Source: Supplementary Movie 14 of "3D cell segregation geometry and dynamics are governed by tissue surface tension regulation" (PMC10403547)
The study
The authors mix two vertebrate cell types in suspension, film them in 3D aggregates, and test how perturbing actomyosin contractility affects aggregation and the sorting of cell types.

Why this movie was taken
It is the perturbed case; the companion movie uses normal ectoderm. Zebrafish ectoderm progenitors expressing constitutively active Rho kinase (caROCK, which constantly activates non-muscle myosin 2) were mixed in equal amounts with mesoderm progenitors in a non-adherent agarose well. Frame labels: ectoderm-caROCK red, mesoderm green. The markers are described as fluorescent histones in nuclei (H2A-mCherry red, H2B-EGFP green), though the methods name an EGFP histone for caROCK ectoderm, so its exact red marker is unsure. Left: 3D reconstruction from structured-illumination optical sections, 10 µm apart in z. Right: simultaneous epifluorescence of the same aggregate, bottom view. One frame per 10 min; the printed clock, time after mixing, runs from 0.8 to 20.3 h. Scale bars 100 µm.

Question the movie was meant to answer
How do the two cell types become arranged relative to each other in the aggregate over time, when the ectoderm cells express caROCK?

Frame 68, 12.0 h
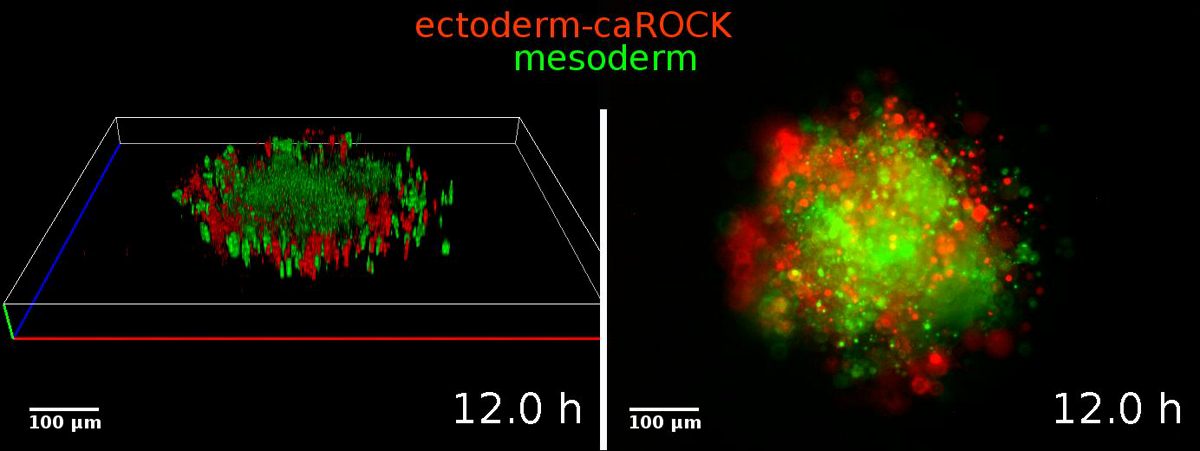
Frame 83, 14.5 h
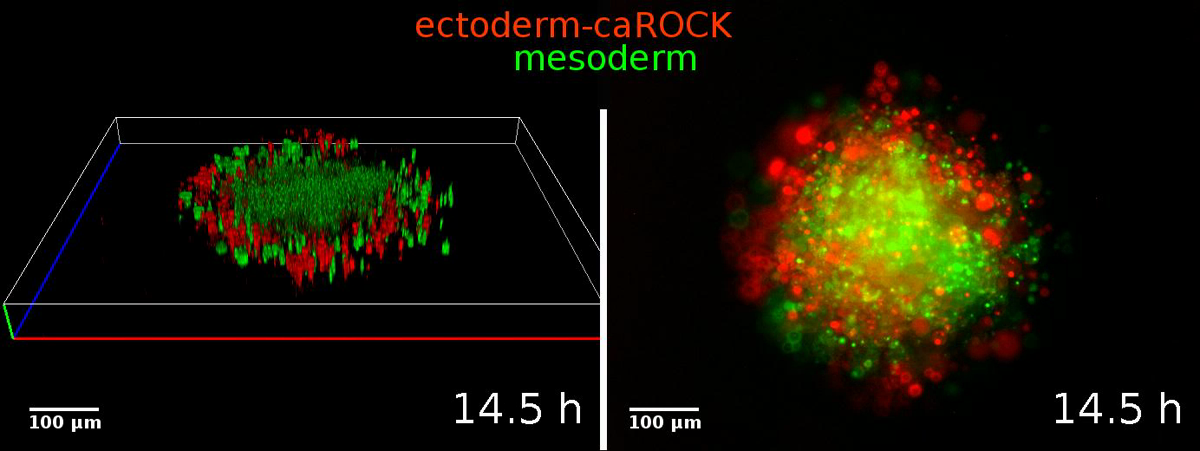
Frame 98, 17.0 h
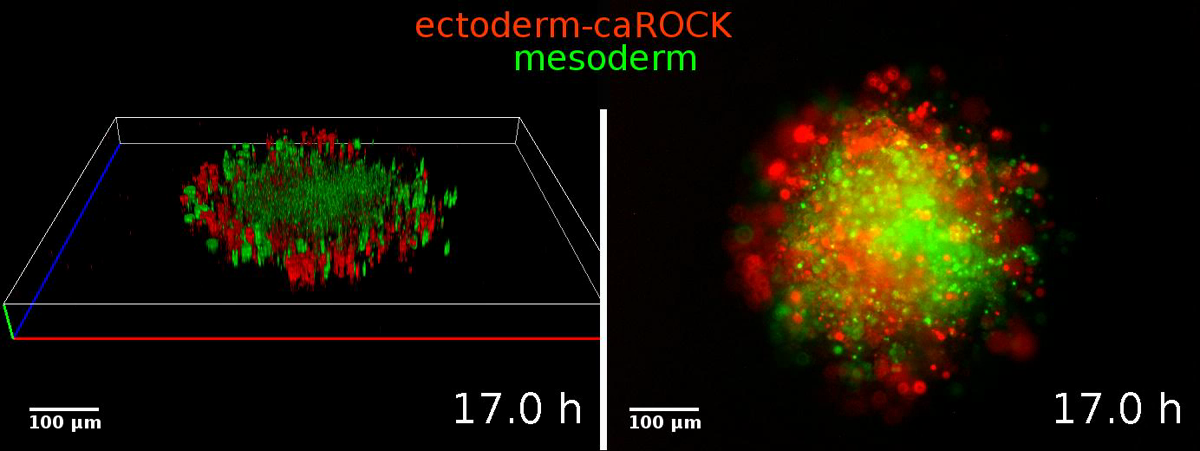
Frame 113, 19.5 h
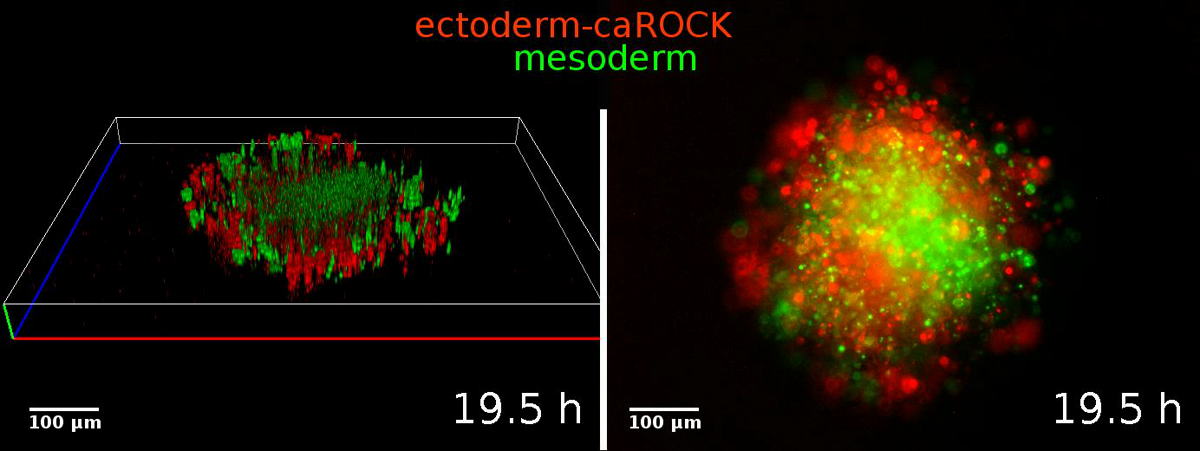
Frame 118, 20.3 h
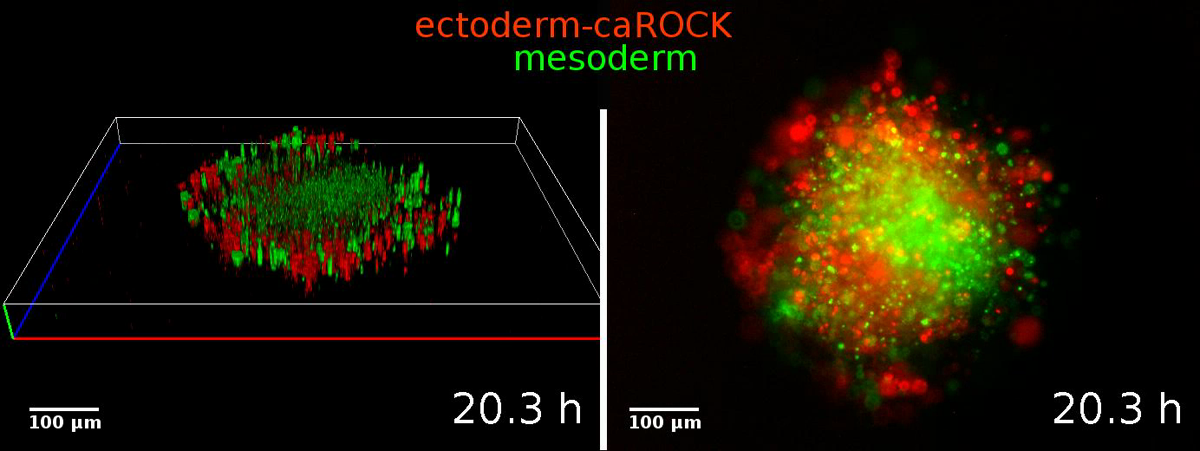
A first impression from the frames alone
Late ectoderm build-up in the core partly runs against the earlier outward sorting. Seen: until about 12 h mesoderm gathers centrally and ectoderm is enriched outside. From about 12.5 h ectoderm signal builds in part of the core, and the reconstruction shows more ectoderm between core and near flank after about 17.5 h. Sorting therefore looks biphasic rather than one slowing approach to a shell. Inference: caROCK activity, if supplied transiently, could fall over the movie so that some ectoderm regains a normal inward tendency. Alternatively, cells could differ in caROCK dose, so that low expressers stay or move inside while high expressers stay out. A side-by-side (partial engulfment) end state or a depth effect are rivals.

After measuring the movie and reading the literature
Late one-sided ectoderm patch in inverted aggregate
In one aggregate, a patch rich in high-contractility ectoderm builds up on one side of the mesoderm core after about 12 hours, a local loss of sorting, while the mesoderm-inside arrangement of the whole aggregate persists to the end; why the patch forms is untested.

What cannot be tested comes first. There is one caROCK sorting movie (N = 1), no caROCK tag, no myosin time course and no raw z-sections. The cause of the late change, and whether ectoderm entered or mesoderm left, is therefore open.

caROCK ectoderm mixed with mesoderm sorts inverted, mesoderm inside. The first reader saw ectoderm building up in part of the core after about 12.5 h and proposed biphasic sorting, perhaps from fading caROCK.

The local patch is real. In the bottom view the lower-left core goes from 0.81 to 1.26 times the rest of the core within the red channel, while green goes from 1.15 to 0.50. The sectioned reconstruction agrees: the same quadrant goes from 0.96 (f64-72) to 1.63 (f113-118) while the right front falls from 0.78 to 0.34. A changing gain cannot produce these within-channel ratios, although it does inflate the raw impression: display maxima are pinned in 14 of 14 sampled frames and total red doubles.

Is sorting biphasic? Locally, partly yes. Radial separation in the lower-left quadrant drops from 0.10 to 0.03, and the sectioned core loses part of its green-inside contrast, with red core/rim rising from 0.36 to about 0.5 and green falling from 1.80 to 1.45. Over the whole aggregate in the bottom view, no loss of inversion is seen: separation rises to about 0.09 and stays above its 7.5 h level in 48 of 48 later frames at three mask thresholds. A small final dip depends on the mask. The two panels thus disagree about how general the late decline is. The bottom view sums depth, and the sectioned panel is a thresholded rendering measured in a fixed ellipse.

Tracked in-focus nuclei give no sign of ectoderm moving inward relative to mesoderm (-0.05 +/- 0.22 % per hour; 239 and 217 tracks). An injected 2% shift was recovered, but the same tracker barely saw the genuine earlier sorting and missed it in the control, so this is weak evidence.

I favour off-centre, incomplete inverted sorting, at about 55%: the mesoderm core ends up right of centre and ectoderm lies beside it. Control Movie 13 has a milder late asymmetry without loss of sorting, and Supplementary Fig 5b shows other uneven caROCK aggregates at 12 h. Across 15 aggregates ectoderm cluster size does not rise late (Fig 9c), though that does not measure position. Depth overlap is the main rival. caROCK came as mRNA, so fading is possible but would have to act on one side.

The paper shows images at 12 h only and does not describe the patch. Sorting orders that reverse as aggregates mature are known from mouse ES cells (PMC7788919). What is left as new is one late, one-sided patch.

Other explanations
(1) Depth overlap plus display scaling as main cause (about 22%). For: bottom view sums depth; pinned display maxima and returning red background; the sectioned rise is late, around f100-103, when rare red specks also appear outside the aggregate (0-18 px). Against: within-channel quadrant ratios change in both panels. Raw z-sections, the decisive test, are not available. (2) caROCK activity fading, ectoderm regaining inward tendency (about 9%). For: mRNA delivery; late fall of core/rim separation in the sectioned panel and local reversal in SW. Against: one-sided; no loss of inversion in 48 of 48 frames in bottom view; no late rise of ectoderm cluster size over 15 aggregates (Fig 9c). No caROCK or p-MLC time course could be run. (3) Dose variation, low expressers inside (about 9%): caROCK is untagged, untestable; does not by itself predict one-sidedness. (4) Dying cells, marker maturation, bleaching (about 5%): could feed diffuse red, but the in-focus component rises too.

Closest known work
PMC7788919 (opened, passages; nearest for the idea): mouse ES aggregates reverse their sorting order on maturation, adhesive cells first inside and then forming an outer layer from about 40 h; there the reversal is global and repeated, here it is local, in one aggregate, with inversion persisting. PMC10403547 (opened; source): same experiment and inversion, no late patch. PMC5450835 (opened, passages): zebrafish ectoderm-mesoderm envelopment at 5 h, degree set by interfacial tensions and osmolarity; no caROCK sorting in the passages read. PMC5537356 (abstract only): Xenopus ectoderm-mesoderm separation needs heterotypic interfacial tension. Left as new: only the description of a late one-sided ectoderm patch in one caROCK aggregate.

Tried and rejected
Raw red fraction over time: confounded by display scaling, rim rises too. Spot tracking for ectoderm-specific inward flow: null but weak power. Red specks as noise monitor: 0-18 px, too few to explain the change. The late whole-aggregate dip: depends on mask threshold. My first draft's flat statement that sorting simply plateaus was narrowed after a check, since the sectioned panel and the SW quadrant go against it. Movie 11 as an inverted analogue: bottom-view index stays near zero, uninformative. Literature search for caROCK ectoderm sorting returned only the source for this exact experiment.

